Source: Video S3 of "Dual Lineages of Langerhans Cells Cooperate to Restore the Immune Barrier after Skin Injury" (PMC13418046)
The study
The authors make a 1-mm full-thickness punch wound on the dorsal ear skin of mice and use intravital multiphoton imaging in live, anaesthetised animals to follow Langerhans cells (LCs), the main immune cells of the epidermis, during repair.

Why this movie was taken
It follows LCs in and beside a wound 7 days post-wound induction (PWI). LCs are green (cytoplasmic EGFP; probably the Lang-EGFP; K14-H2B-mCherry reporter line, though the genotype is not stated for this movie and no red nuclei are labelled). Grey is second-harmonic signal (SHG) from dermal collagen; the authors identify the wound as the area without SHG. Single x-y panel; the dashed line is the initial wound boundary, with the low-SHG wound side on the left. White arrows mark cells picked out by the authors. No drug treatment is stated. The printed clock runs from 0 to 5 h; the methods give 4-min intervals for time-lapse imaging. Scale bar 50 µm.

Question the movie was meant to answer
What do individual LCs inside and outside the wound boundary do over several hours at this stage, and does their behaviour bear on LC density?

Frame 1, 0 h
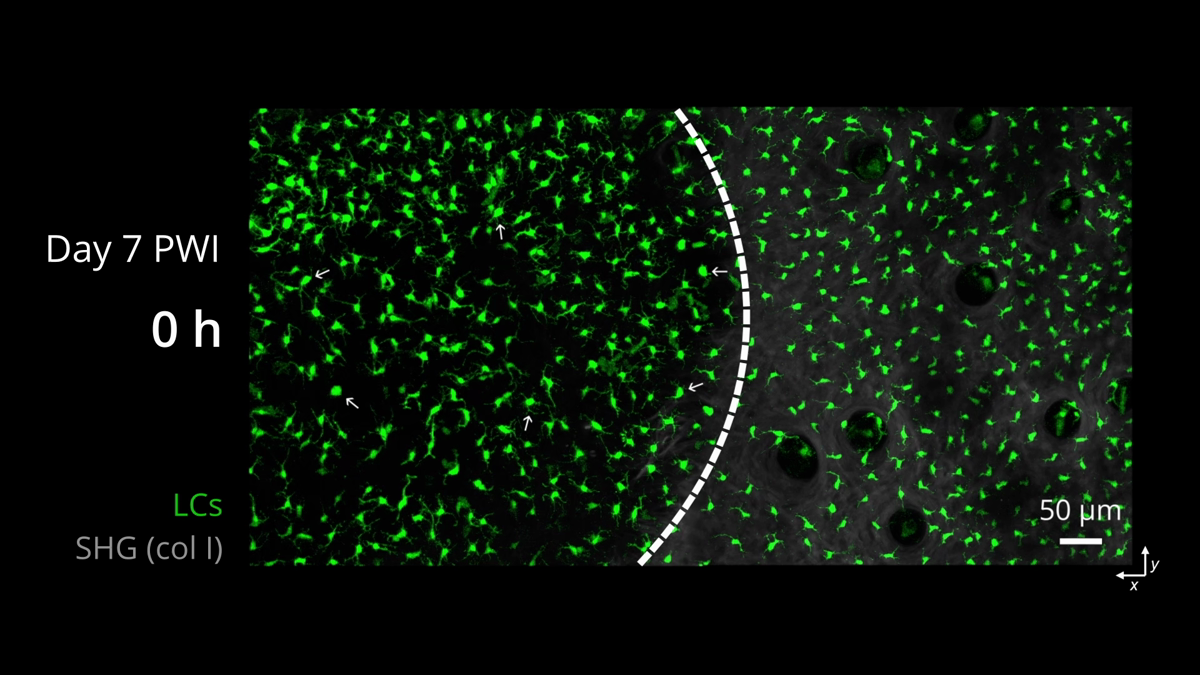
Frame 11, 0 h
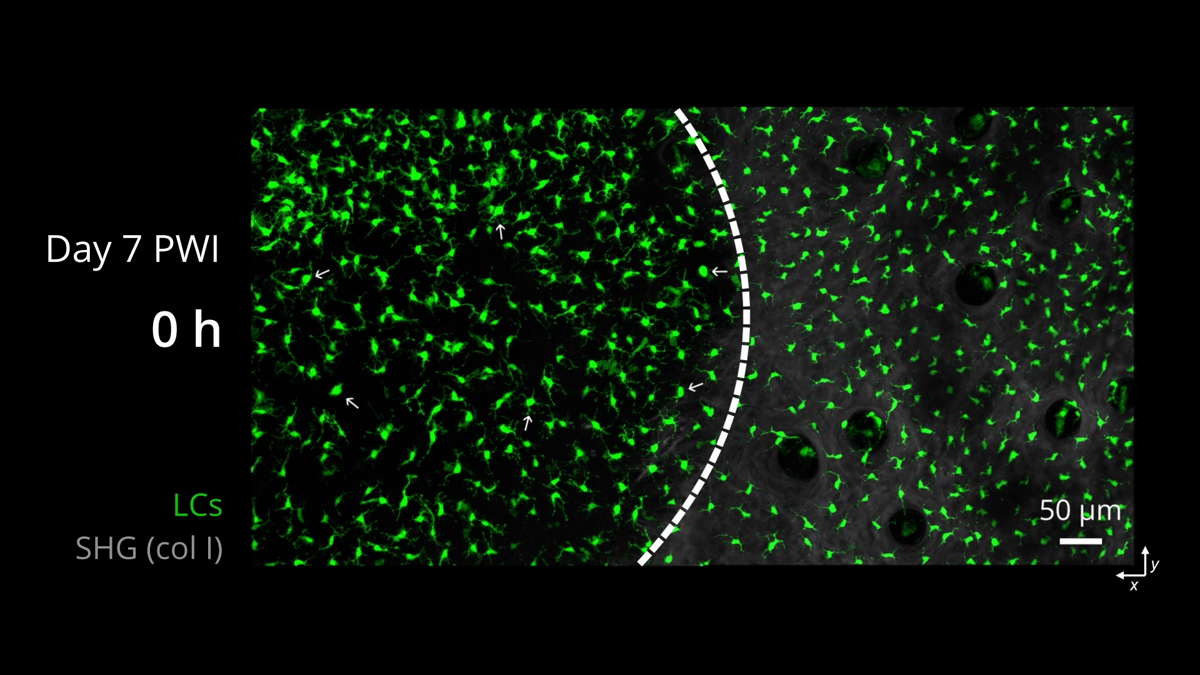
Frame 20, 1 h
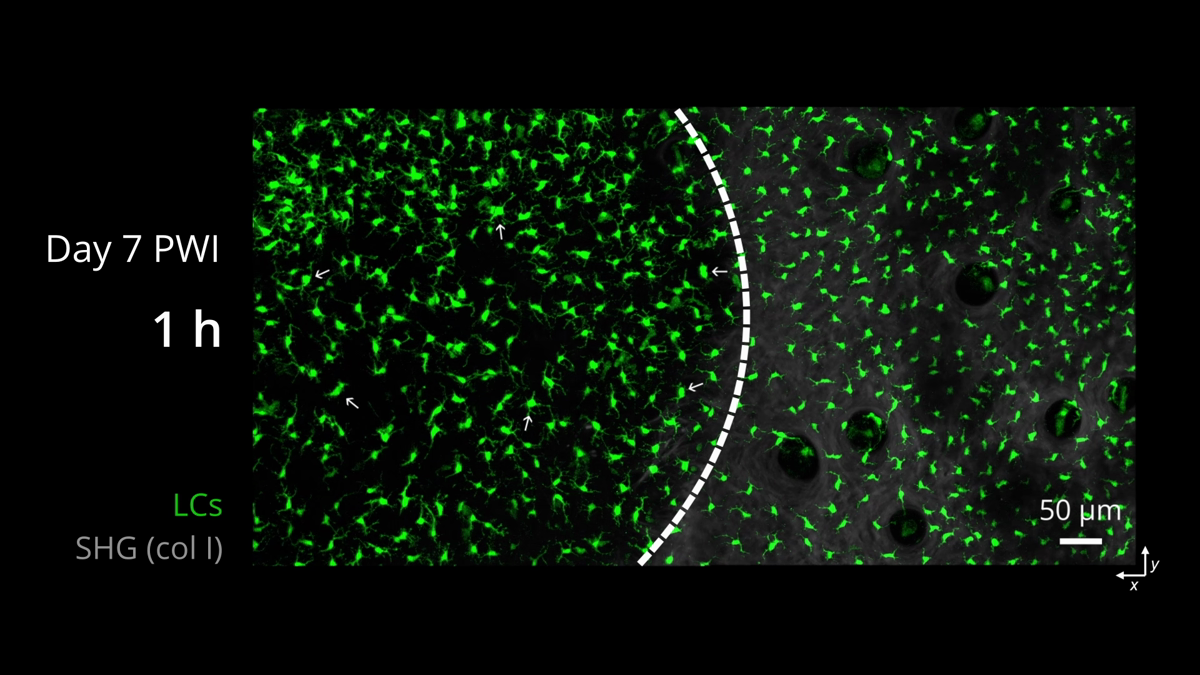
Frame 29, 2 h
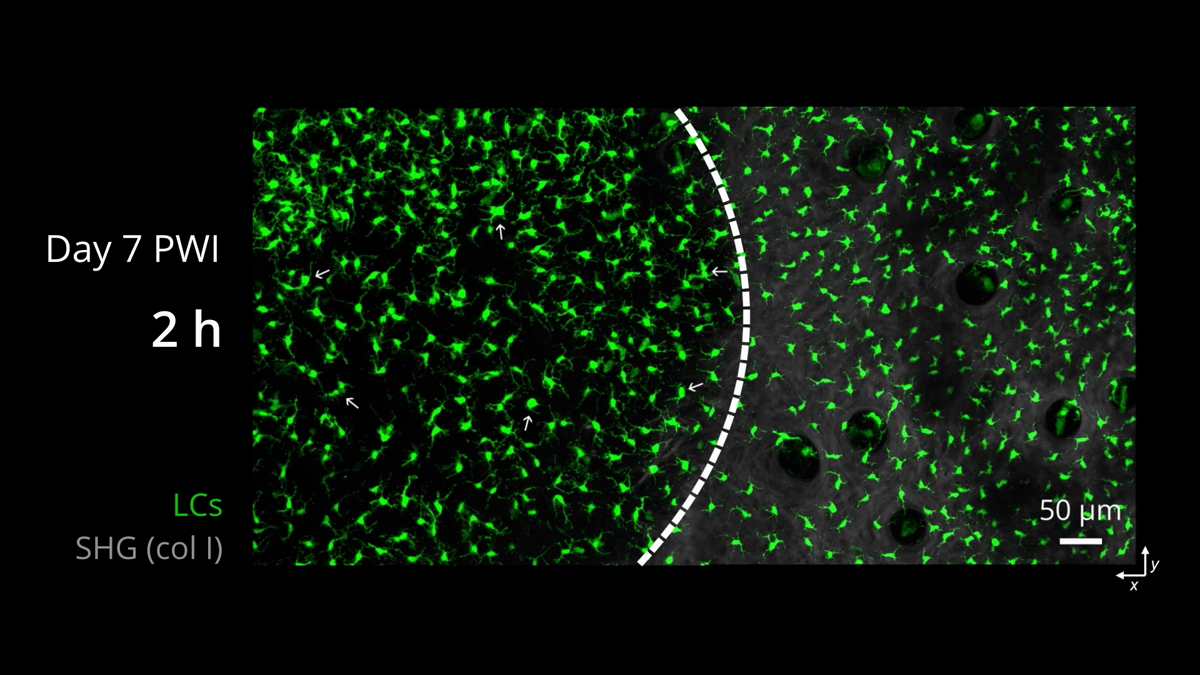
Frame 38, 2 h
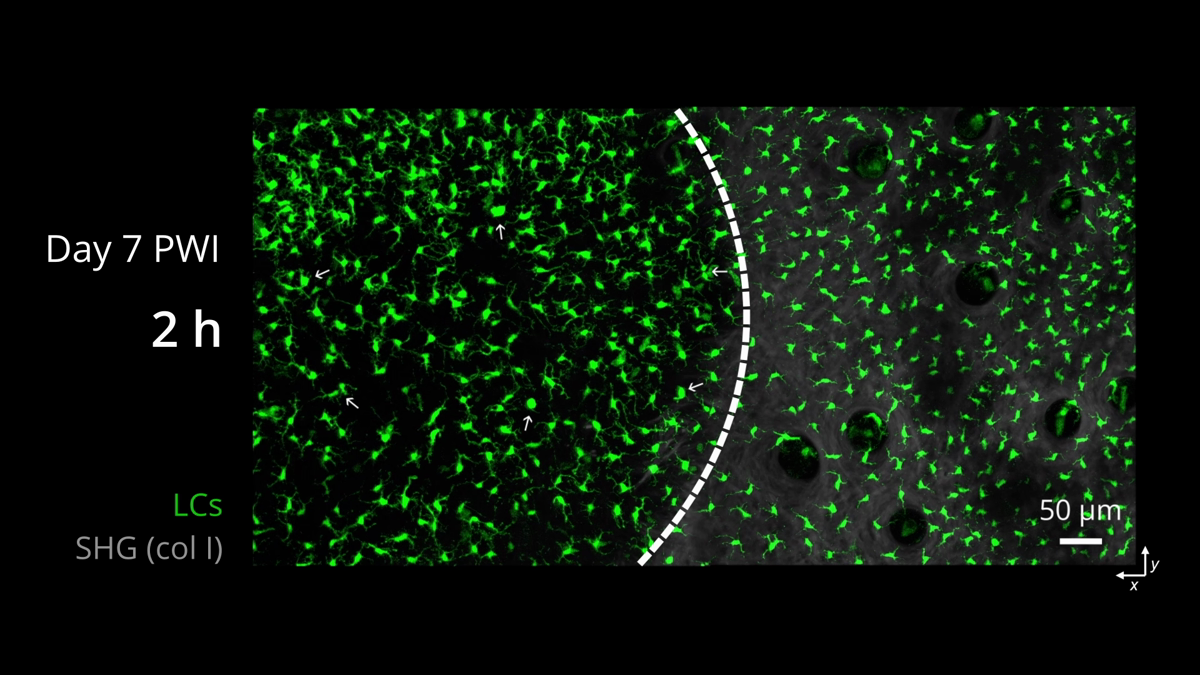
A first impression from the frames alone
Dendrite-bearing Langerhans cells dismantle their arbor, divide and rebuild it within hours. Seen: the sparser-region cell is branched at the start, a sphere in the 2 h period, notched in the 3 h period, and two dendrite-bearing bodies in the 4 h period. Other arrowed cells follow parts of this sequence at different times. Inference: cells that already look differentiated are a source of new wound cells, so an undifferentiated precursor pool is not required for these divisions. LC proliferation is known; the full sequence live in a repairing wound is the valuable part.

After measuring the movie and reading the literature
Branched skin immune cells round up, divide, rebranch
In a healing mouse wound, one Langerhans cell could be followed from branched, to round, to two branched cells in about two to three hours, and five others marked by the authors showed parts of the same sequence, which the authors' own zoomed movie already displays.

What cannot be tested comes first: this movie has no LC nuclear label and no lineage label, so mitosis is read from shape, and the origin and maturity of each dividing cell are inferred.

Langerhans cells (LCs) are branched, yet must divide if the epidermal network is to refill a wound. The first reader saw one arrowed cell lose its branches, round, split and branch again, with others following parts of that path. The pixels confirm this, with a modest count: 1 of 6 arrowed cells shows the complete sequence, 4 of 6 end cleanly as two bodies, 3 of 6 are cleanly seen with processes before rounding, and 2 of 6 are already round at the start. One starts as two touching bodies and is ambiguous; one has not finished.

In the complete case, retraction begins about frame 24, the cell is nearly spherical at 33-35, a cleft appears by 41, processes return at 50-54 and two branched bodies are present by 61. Video S4 is a finer-sampled zoom of the same cell, not a repeat. There, process peaks fall from 4-7 to 2-4 and projected body area rises from 80 to about 116 um2. Neighbours keep their branches, so focus loss does not explain it. The printed clocks disagree; the sequence takes about 2 to 3 h.

A thin process seems to persist through rounding in that cell, but in only 1 of 4 followed into rounding. Its signal fades at times, a soma halo lies on the same side, and the angular profile as a whole does not match the mother's. It may be a retraction fibre. Daughters do not generally reuse the mother's branch positions.

The sequence is not special to the day-7 wound: one LC far from the wound in the day-2 movie also rounds and splits. One event gives no rate.

The interpretation, that already branched cells supply new LCs, is partly supported: directly for shape in 3 of 6 cells, and for origin only through the paper's other animals. There, only pre-labelled resident LCs are in the wound at day 5, progenitor-derived cells are rare at day 10, and Ki67-positive LCs peak at day 7.

The authors report these divisions and display the sequence in Video S4. I read the Fig 3D,E legends but could not view the images. What remains new is only a worded description of the arbor cycle, which general mitotic rounding predicts. Overall: real, ordinary, largely already shown.

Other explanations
(1) Two overlapping cells that separate: about 0.03 for the sparser cell (single high-solidity body for more than 2 h); about 0.4 for the upper-centre arrow. For the two cells already round or bilobed at f1, about 0.05-0.1.
(2) Rounding from damage, death or activation: about 0.02 for cells ending as two branched bodies; open for the cells still unresolved at the end (deep-left, (682,354), (317,311)).
(3) Focus, projection or drift: about 0.02; neighbours keep dendrites in the same frames.
(4) Recently arrived precursors with transient processes: about 0.12; against it, processes lasting about 1.5-4 h before rounding, and the paper's lineage timing. Not excluded for any single cell.
(5) The retained thin process is a retraction fibre, a neighbour's process, or partly soma blur: together more likely than a retained dendrite.

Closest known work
Nearest, opened: PMC13418046 (source). Same cells, same divisions, and a zoom movie of the same sequence. Left as new: only a worded, measured description of the arbor cycle, plus an unproven retained process in one cell.
PMC7619237 (opened passages): in endothelial and other mesenchymal-like cells, very protrusive cells keep protrusions through mitosis while less protrusive ones retract and round. The LC rounds nearly fully.
PMC4640173 (opened passages): LC network built and kept by local proliferation; no live division in the passages read.
PMC13748888 (opened passages): same group, dividing LC transcriptional cluster; no live division in the passages read.
PMC7982483 (opened passages): microglia live imaging review, including division in vivo; no arbor sequence in the passages read.
PMC2806478: tried, not in the open collection; title only.
PMC5290330 (abstract only): neuroepithelial cells retract the basal process in division and both daughters regrow one.
PMC7423972 (abstract only): mitotic rounding review.

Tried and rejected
Daughters reusing the mother's dendrite positions: not supported, r = -0.20 and -0.03, ranks 57 and 36 of 72 shifts. S4 as a repeat: rejected, same cell. Sequence special to day 7 or the wound: rejected by one day-2 event far from the wound. First S4 tracking used a wrong start (discarded, redone). The S3 shape measurement stopped with an error partway, so most cells rest on visual sequences. The detector picks compact non-dividing cells and gives no rates. Its 5 of 5 positive control used a cell pasted at full brightness, so it may miss dimmer day-2 divisions.

